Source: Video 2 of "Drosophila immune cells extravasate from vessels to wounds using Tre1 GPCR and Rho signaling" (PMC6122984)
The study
The authors look for a stage of Drosophila pupal development at which the behaviour of immune cells (hemocytes) in and around the developing wing veins can be filmed live, before and after laser wounding, and then test the role of selected genes in hemocytes.

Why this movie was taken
It is part of the basic description of the developing wing and its hemocytes; the paper mentions no wound for this movie. A living pupa, removed from its case, is filmed in one panel. Printed labels mark the wing, the pupal leg and the pupal abdomen. Green is Ecad-GFP (E-cadherin, at epithelial cell junctions); red is nuclear RFP driven by srp-Gal4, marking hemocyte nuclei. The printed clock runs from 0 h to 8 h over 55 frames, so about 9 min per frame if evenly spaced. The pupa's age at 0 h, the microscope used (confocal or light-sheet) and the scale bar length are not given in the material available.

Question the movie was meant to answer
What, if anything, changes in the shape of the wing and in the positions of its hemocytes over this period of pupal development?

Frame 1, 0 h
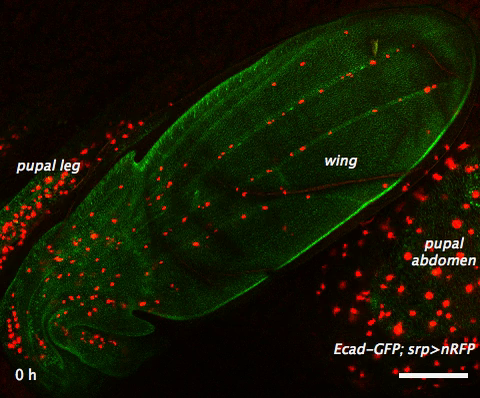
The pupal wing is a flat sac of two epithelial sheets, dorsal and ventral, joined by E-cadherin-rich junctions within each sheet and pressed together at their basal faces. Where the sheets stay apart, they leave veins, channels through which hemolymph and hemocytes can move; between veins there is little room. Hemocytes are macrophage-like cells that clear debris and respond to wounds, so their access to the tissue depends on this architecture. In other studies, the hinge contracts during pupal life and pulls on a blade anchored at its margin to the overlying cuticle, which narrows and lengthens the blade. This unwounded recording can test whether shape and hemocyte positions change together.

At 0 h the blade is broad and paddle-shaped, with notches separating it from a wide hinge. Vein patterning is already under way: Ecad-GFP is stronger along two long lines, probably L3 and L4, and along the margin. Distal hemocyte nuclei sit mostly in single file on those lines, with few between them, as expected if the veins are the available space. Nearer the hinge they are scattered, suggesting looser confinement there. The leg is densely populated. Some large, round abdominal nuclei may be fat body, since srp drivers can also label it.

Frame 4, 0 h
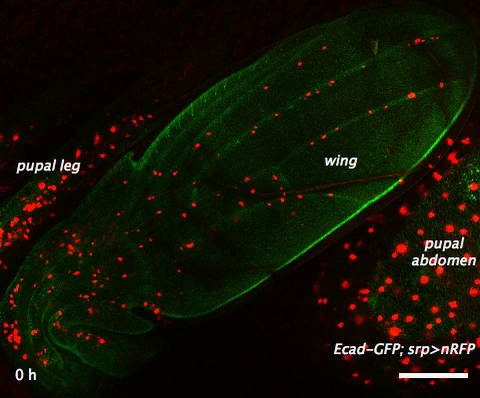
Hemocytes are already moving inside the wing while the epithelium holds its shape: the notches, margin and vein lines stay nearly in place, and no hinge contraction is resolved yet. Along the probable L3, a large nucleus and its neighbours advance step by step toward the tip, where several now bunch, perhaps because the lumen narrows or ends there. The leading cell of the vein anterior to it, probably L2, drifts toward the hinge instead. On L4 a large nucleus drops back proximally and then partly returns, while the smaller cell just ahead of it first steps distally, is set back, and ends nearer the tip. None of those followed cuts across intervein tissue, which strengthens the idea that the veins act as tracks.

Neighbours travelling together on L3 suggest hemolymph carrying loosely attached cells, but opposite directions in different veins, and briefly between two neighbours on L4, argue against a single wing-wide push. Active crawling remains possible at this sampling. E-cadherin signal in the hinge fades, but focus or bleaching could explain that, so junction loss cannot be inferred.

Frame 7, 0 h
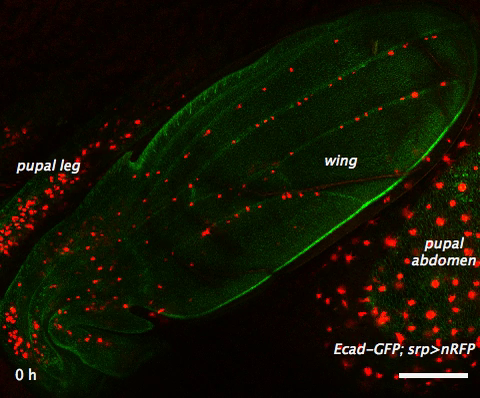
Hemocytes are now lining up in the probable L5 as well, so a posterior region where they looked scattered shows the same vein-based organisation as L3 and L4. An elongated cluster near the base shifts distally with one brief setback, and a file of nuclei fills in ahead of it toward the bend of the vein. The distal wing is therefore probably supplied from the hinge.

Movement within each vein is to and fro. On L3 the large nucleus apparently turns back from the tip and the bunch spreads out, so my suggestion that cells pile up where the lumen ends looks weak. On L2 the leading cell appears to reverse distally. On L4 smaller nuclei advance while a large one barely moves: probably some cells adhere while others crawl or are carried by hemolymph.

The notches and margin hold their positions, so this redistribution precedes any resolved wing reshaping.

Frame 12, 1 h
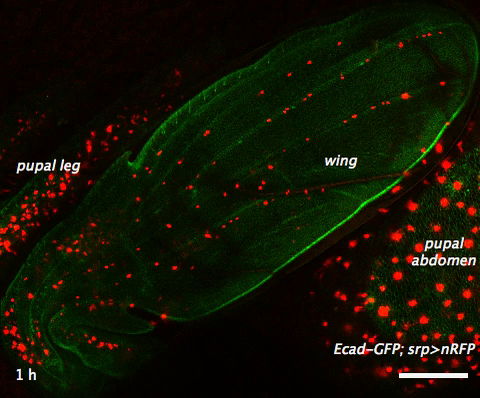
The veins are working as two-way tracks: hemocytes keep entering and advancing, but individual cells shuttle within them. On the probable L4, the large nucleus moves toward the tip and bunches briefly with neighbours, then returns slightly proximal to its starting point. My earlier suggestion that it was held by adhesion is therefore weakened, or any attachment is transient. On L3 the large nucleus steps back and forth with a small net distal gain, ahead of a loose string of nuclei near the tip.

Proximal L4 gains a small group of nuclei, while the L5 file spreads out along the vein. This fits supply from the hinge, although cells entering from another depth could also contribute. Pulses of hemolymph, perhaps driven by body movements, could produce such reversals; crawling could too.

The blade keeps its overall shape and width. A slight kink in the posterior margin near the end of L5 is too local to show hinge-driven elongation.

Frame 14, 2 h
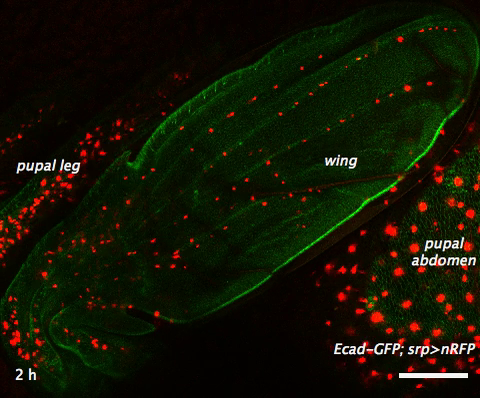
Hemocytes are filling L2 into a longer, more evenly spaced file by moving in both directions: the leading cell holds, then drops back toward the hinge while followers nearer the hinge step distally. Opposed movement within one vein is hard to explain by a single hemolymph pulse and favours at least some crawling, though identities are uncertain at this sampling. On L3 the small nuclei advance along the vein's curve to the tip as the large one surges and falls back. L4's large cell also overshoots slightly, while the file at the base of L5 thins, so filling is not steady everywhere.

The epithelium is starting to change on both sides of the blade: the distal posterior margin indents, and within the same 20 minutes a dark crease opens between distal L2 and L3, just anterior to L3, while the hinge notches stay put. Short projections along the anterior margin are probably developing bristles, suggesting a pupa older than the hinge-contraction stage I used as a framework. Buckling of an expanding sheet inside its cuticle is therefore a plausible alternative.

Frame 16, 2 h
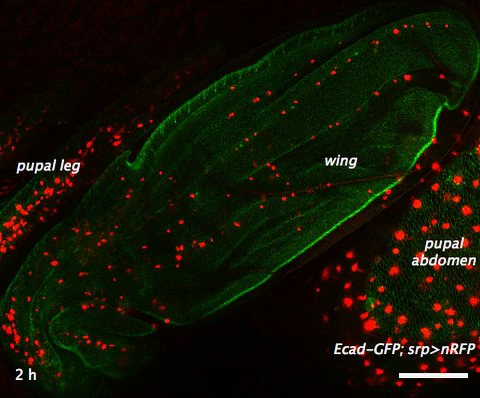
The wing epithelium is now folding near its tip from both sides: within about 20 minutes the shallow dent in the distal posterior margin sharpens into a deep notch, and the crease just anterior to distal L3 lengthens and gains a crisp edge, as if the L3 side were beginning to override the strip that carries L2. E-cadherin stays bright and continuous around the notch, so this is a bend in an intact sheet, not a tear. With the hinge notches steady and the blade no longer or narrower, local buckling of a sheet expanding inside a fixed cuticle fits better than hinge pull, although local contraction or a body movement remains possible.

The fold also changes the hemocytes' track. Distal L4 curves anteriorly, and its large cell shifts sideways with it while making little progress along the vein, so it is probably carried by the tissue. A smaller cell ahead goes distally, then slips back slightly. On L3 the large cell surges and retreats as the string near the tip changes its spacing. Shuttling within the veins therefore continues while the wing deforms.

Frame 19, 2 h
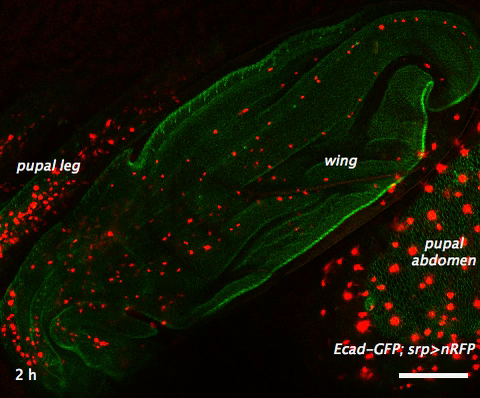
The fold is growing from a local notch into a bend that spreads through the blade. Over about half an hour, the notch in the distal posterior margin moves deeper and the tip curls around it, while a dark groove, probably epithelium folded out of the focal plane, lengthens proximally along distal L4. On the other side the distal strip bearing L2 and the anterior margin slips beneath the L3 edge, so L3 now lies close to the visible outline near the tip. Fine pleats also sharpen in the posterior blade. The hinge notches and abdomen barely shift, so a sheet gaining area inside its fixed cuticle still explains this better than hinge pull or body movement. Local contraction is not excluded, and cell area is not resolved here.

The bent veins apparently remain passable to hemocytes. On L4 the large cell rounds the curve distally, closing on a smaller cell that hardly moves, so it is no longer just carried by the tissue; two more appear to advance behind it. On L3 the string extends around the tip, while the large cell drifts proximally. These differing movements again favour some crawling or uneven adhesion over uniform flow.

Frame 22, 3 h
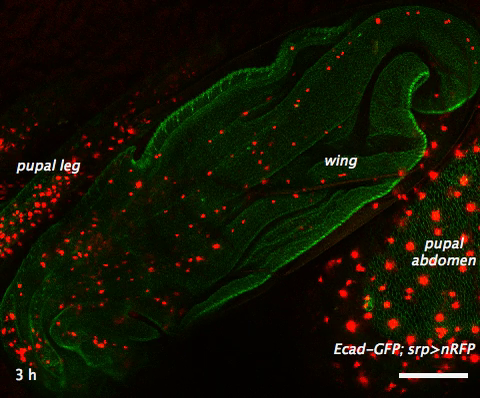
The wing epithelium is now folding along both edges, as expected if a growing sheet buckles inside its cuticle. Over about half an hour, the distal anterior margin bends from a shallow wave into a sharp step, while the posterior margin beside the notch curves into an S. E-cadherin stays continuous along both margins, and the hinge notches barely move, so a contraction at one site now seems less likely. Cell flattening could supply the extra area, but it is not resolved here.

Hemocytes keep moving through the deforming veins. The probable leading L2 cell advances in steps toward the new anterior bend, while the large L3 cell surges distally and then retreats. Distal L4 shows fewer cells, and its large nucleus fades beside the dark groove. It may have left the focal plane, so emptying cannot be concluded.

In the abdomen, small nuclei rearrange among large ones that shift little, supporting a mix of mobile hemocytes and probable fat body.

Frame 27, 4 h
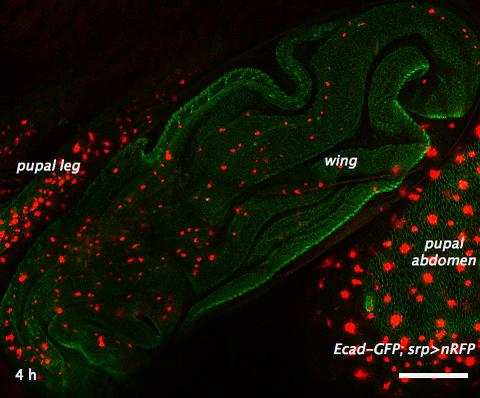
The growing wing epithelium is now taking up most of its visible new folding at the anterior edge. Over about 45 minutes, the distal anterior margin turns from a step into a deep U-shaped loop, while the earlier posterior notch changes less. The groove along L4 sharpens and runs farther toward the hinge, so folds from both sides divide the blade into a serpentine shape. E-cadherin remains continuous around the loop. The anterior hinge notch, which I called steady, now shifts slightly toward the tip, opposite to the direction expected from hinge pull. This favours area growth under confinement, with cell expansion probable but unresolved.

The probable L3 is displaced with the tissue, and its hemocytes still follow its new curve in single file. The large cell near the tip apparently advances again. The L2 leader is no longer visible in the fold; it may have retreated or left focus. Near the base of L5, several hemocytes form a looser cluster, so redistribution continues there too.

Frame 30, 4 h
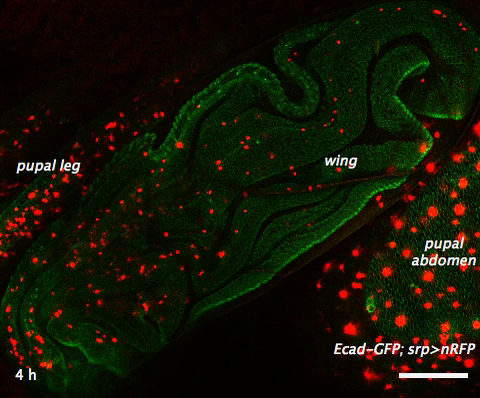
The wing epithelium continues to buckle at its anterior edge, and the folding now spreads toward the hinge. Over about half an hour the U-shaped loop swings distally and deepens a little. The margin just proximal to it bulges outward, and a groove beside it sharpens and lengthens back along the anterior blade. Both hinge notches now shift toward the tip, the posterior one a little less than the anterior and narrowing as it goes, while the abdomen barely moves. This supports growth of the sheet against a confining cuticle over hinge pull or a whole-body shift, and the hinge itself may be expanding and pushing on the base of the blade.

Two nuclei appear late at the outer side of the loop's distal arm, one on its edge and one over the dark gap beyond it. They could be in the marginal vein, or in L2 within the strip tucked under L3, so they do not show whether a lumen is open around the loop. Along L3, hemocytes crowd at the bend beside the loop. Near the tip the large cell edges forward as a smaller follower apparently slips back. The L5 base cluster loosens, its leading nucleus moving distally early and then pausing.

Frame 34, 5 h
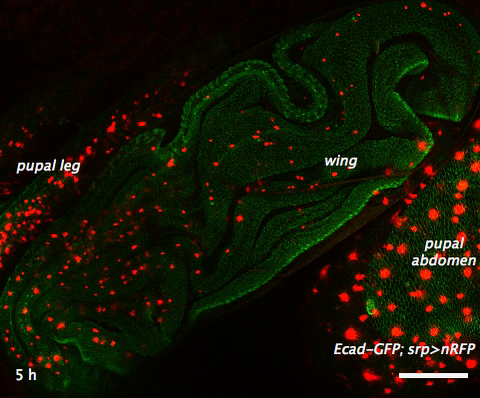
The wing epithelium continues to buckle anteriorly, and the hinge is now clearly part of the change. Over roughly 40 minutes the U-shaped loop deepens and swings distally, both hinge notches follow toward the tip, and curved grooves sharpen in the hinge just proximal to the blade. At the same time the folds at the hinge's base shift the opposite way, toward the body, so the hinge lengthens by about 3% rather than contracting. The fold near the tip is nearly unchanged, so added area seems to be taken up along the anterior side and in the hinge.

Hemocytes keep shuttling through the folded blade. The large L3 cell near the tip retreats, then partly rebounds, and the crowd at the L3 bend loosens. A large cell at the base of L5 apparently advances early, then slows. Nuclei reappear along the groove near probable L4, supporting focus loss over emptying. The nuclei beside the loop's distal arm are no longer clear, so passage there remains unproven.

In the abdomen, two adjoining E-cadherin-rich rings are overlapped by RFP early in the interval, and small nuclei then sit beside the lower ring. These may be hemocytes inspecting a structure, but engulfment is not shown.

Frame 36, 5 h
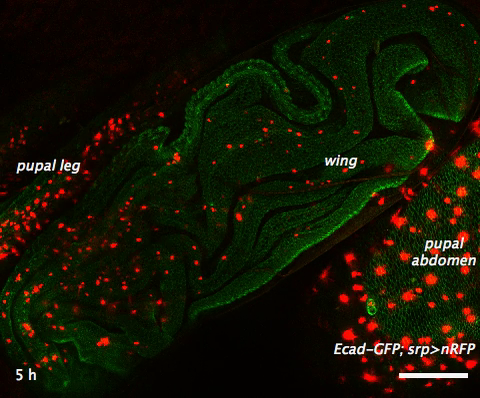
Hemocytes keep circulating while wing folding slows: over about 20 minutes the anterior loop and hinge notch shift only slightly toward the tip, and the posterior fold holds. In the anterior margin, one nucleus advances in two similar steps toward the loop, and another is visible in the loop's proximal arm by the end. The marginal vein therefore probably stays open up to the fold, though passage around it is still unproven.

Hemocytes along L3 respace from a crowd at the bend into a longer file, while near L4 a nucleus moves distally early. The large cell at the base of L5 barely moves. These contrasting movements again suggest local crawling or differing adhesion rather than shared flow alone.

In the abdomen, the two E-cadherin rings hold their form, each much wider than a neighbouring epidermal cell; they could be two rounded cells or the rims of a small opening. The small nuclei beside them change position, and RFP moves from the lower edge to overlap the upper ring. Hemocyte contact or uptake is possible, but overlap in depth would look the same.

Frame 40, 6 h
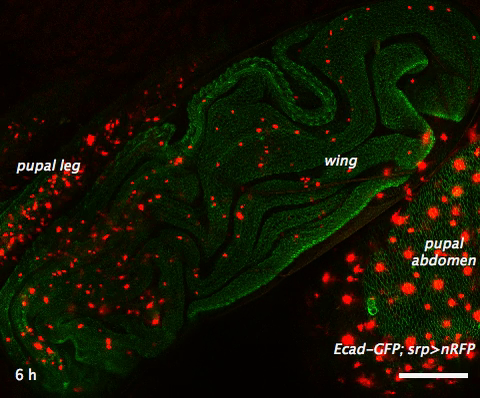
Wing folding continues only slowly, while hemocytes still redistribute through the veins. Over about 40 minutes the anterior loop and hinge notch creep slightly toward the tip, and the posterior fold barely changes. The sheet may be nearing the limit of its growth or of the space under the cuticle.

Along probable L3, beyond the bend, hemocytes form a longer string toward the tip by the end, so the lumen probably still admits cells. The nucleus at the proximal arm of the anterior loop moves deeper into the loop, about twice as far as the tissue, so it was not simply carried, although it ends at the arm's edge, where depth is uncertain. Several nuclei appear together beside the L4 groove late on, by arrival or return to focus. The large cell at the base of L5 steps distally twice, then returns abruptly almost to where it began: it shuttles like the others and is not held in place.

In the abdomen, RFP shifts from the upper to the lower E-cadherin ring, then to its side, and is largely gone while both rings persist. This weakens the idea of uptake and fits a passing hemocyte, in contact or merely at another depth.

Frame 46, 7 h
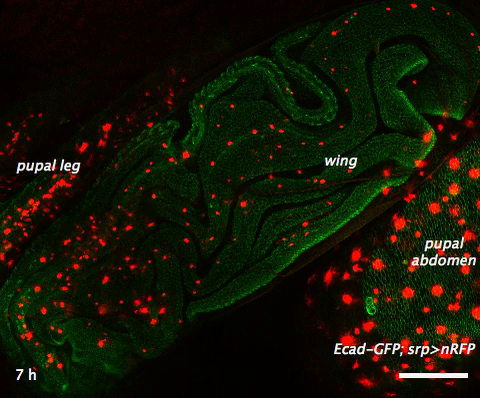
The wing epithelium has nearly stopped reshaping, yet its hemocytes keep moving, so their movement does not depend on ongoing folding. Over about an hour the anterior loop and posterior fold hold their form, and the anterior hinge notch creeps only slightly toward the tip. This strengthens the idea that the sheet is close to filling the space under its cuticle, although growth itself may have slowed.

The large cell at the base of L5 keeps shuttling: it moves distally in steps, apparently surges about midway, then falls back, surges again less far and falls back once more, keeping a small net advance. Repeated returns of this kind fit pulses of hemolymph, or crawling that keeps reversing. More nuclei appear in the posterior pleats by the end, so cells probably still enter there, though some may have come into focus.

Many small hemocytes in the hinge regroup between almost every pair of frames, too fast to follow individually. Looser confinement, with cells crawling or stirred by hemolymph, would explain this. The abdominal E-cadherin rings persist while small nuclei come and go beside them, again without evidence of uptake.

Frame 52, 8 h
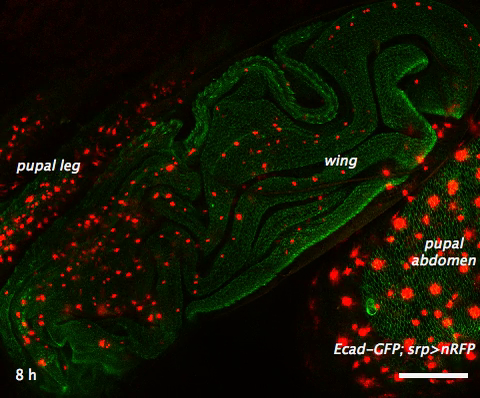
The wing has settled into its folded form, while hemocytes keep redistributing inside it: over about an hour the anterior loop and posterior fold do not move measurably, and the anterior hinge notch creeps by no more than about 1% of the blade's length. This supports the idea that the epithelium has nearly stopped expanding or has run out of space.

The hinge acts like an open compartment for its small hemocytes, which start as a smeared central group, spread by about midway, bunch briefly near the blade, then disperse. A few large, diffuse nuclei among them stay in place throughout, so the hinge also holds fixed cells, perhaps fat body or attached hemocytes. Beside the anterior notch, a large nucleus or tight pair drifts toward the body, so traffic there is not simply outward.

The large cell at the base of L5 first holds, then shuttles and ends slightly closer to the hinge, so its recent advance was not sustained. The posterior pleats now show fewer nuclei, so I no longer read the earlier increase there as lasting entry; exit, shuttling or focus could explain it.

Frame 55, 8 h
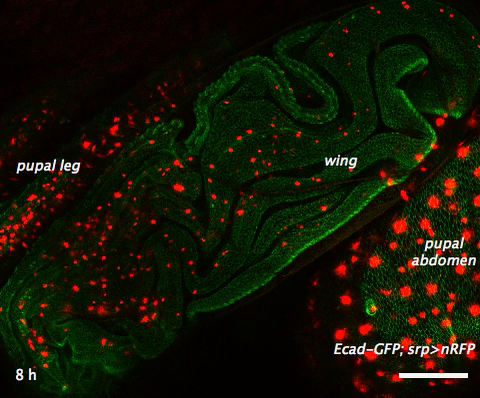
The wing ends the recording with its shape settled and its hemocytes still circulating. Over about half an hour the anterior loop, posterior fold and hinge notches hold still, and hemocytes remain strung along L3's curve. In the anterior margin, a nucleus apparently advances early into the loop's proximal arm, then holds, and a fainter nucleus shifts to and fro within the bend of the loop itself. Because the loop is stationary, the cells themselves probably moved, so the marginal vein is probably open into the bend; no cell is followed all the way around.

The large nucleus or tight pair beside the anterior notch slips toward the body, then returns toward the blade, so the drift I reported was part of the shuttling. Near a vein entrance, two neighbouring nuclei give way to one larger spot, probably two cells meeting or overlapping in depth. The cell at the base of L5 wavers with little net movement. In the abdomen, RFP again overlaps the edge of the lower E-cadherin ring, by contact or at another depth.

Between leg and wing, nuclei brighten and regroup, by cell movement or leg movement through focus. Overall, a broad blade became deeply pleated, probably by growth in a confined space, while its veins continued to carry hemocytes both ways.

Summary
The pupal wing is a double epithelial sheet whose veins give hemocytes narrow routes through an otherwise closely apposed blade. In the first hour about 85% of in-focus nuclei in the distal blade lie on or beside veins that occupy about a third of its area. Files also fill probable L2 and L5, with cells shuttling both ways. Supply from the hinge is likely, but entry was not tracked cell by cell.

From about 2 h the epithelium buckles on both sides nearly together: the distal posterior margin notches, while a crease opens just anterior to distal L3 and the strip bearing L2 and the margin slips beneath it. From about 3 h the remaining anterior margin folds into a loop, and by 4 h the blade is serpentine. The hinge joins in at about 4–5 h, then folding slows and almost stops by 7–8 h. E-cadherin stays continuous along the folded margins, so the sheet bends without visible tearing. Growth under a confining cuticle, probably by cell expansion, is the likeliest cause; growth and buckling of the wing epithelium into a folded structure is known from other work (PMC11634967). Cell area and force were not measured. Hemocytes keep moving throughout, including after the shape settles.

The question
The wing changes from a flat paddle to a deeply pleated sheet, and hemocytes redistribute before, during and after that change. The shape answer is clear: compare 0 and 2 h with 4 h, then 5 with 8 h, when little more folding occurs. The hemocyte answer is partial. The 0 and 2 h frames show vein-aligned files. By 4–8 h nuclei still follow L3's curve, but many in the proximal blade look scattered, and the hinge holds many in-focus nuclei. Shuttling is well supported, and a nucleus within the bend of the anterior loop at the end suggests that vein stays open there. Net entry, complete passage around folds and crawling versus hemolymph flow remain unresolved because of the sampling interval and focus changes.

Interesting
1. Neighbouring hemocytes in one vein apparently moved in opposite directions (L4 at 0 h, L2 at about 2 h). This could mean crawling or uneven adhesion rather than passive flow alone. Confidence is moderate. Faster volumetric imaging with inert tracer beads, and hemocyte-specific Rac inhibition, would test it.

2. As the blade folded, the hinge lengthened. Between about 2 and 8 h both hinge notches moved toward the tip and the hinge's base shifted toward the body, so the distance from its base folds to the anterior notch grew by about a quarter while the abdomen stayed nearly still. The blade may therefore be squeezed from its base by an expanding hinge as well as by its own growth. I am confident of the movement, not the cause; flattening of a curved hinge would look similar. Cell-area maps of hinge and blade, together with cutting the cuticle or locally blocking expansion, would test this.

3. An abdominal E-cadherin-rich structure, visible as two rings by about 4 h, repeatedly coincides with hemocyte-driver signal from early in the movie to its end, yet keeps its form for hours. That persistence fits a normal structure, perhaps a spiracle or sense organ, passed by hemocytes, better than a cell being cleared; a dying epidermal cell under inspection is not excluded. Confidence is low. Z-stacks with hemocyte membrane, caspase and phagosome markers, with and without Draper, would distinguish these.

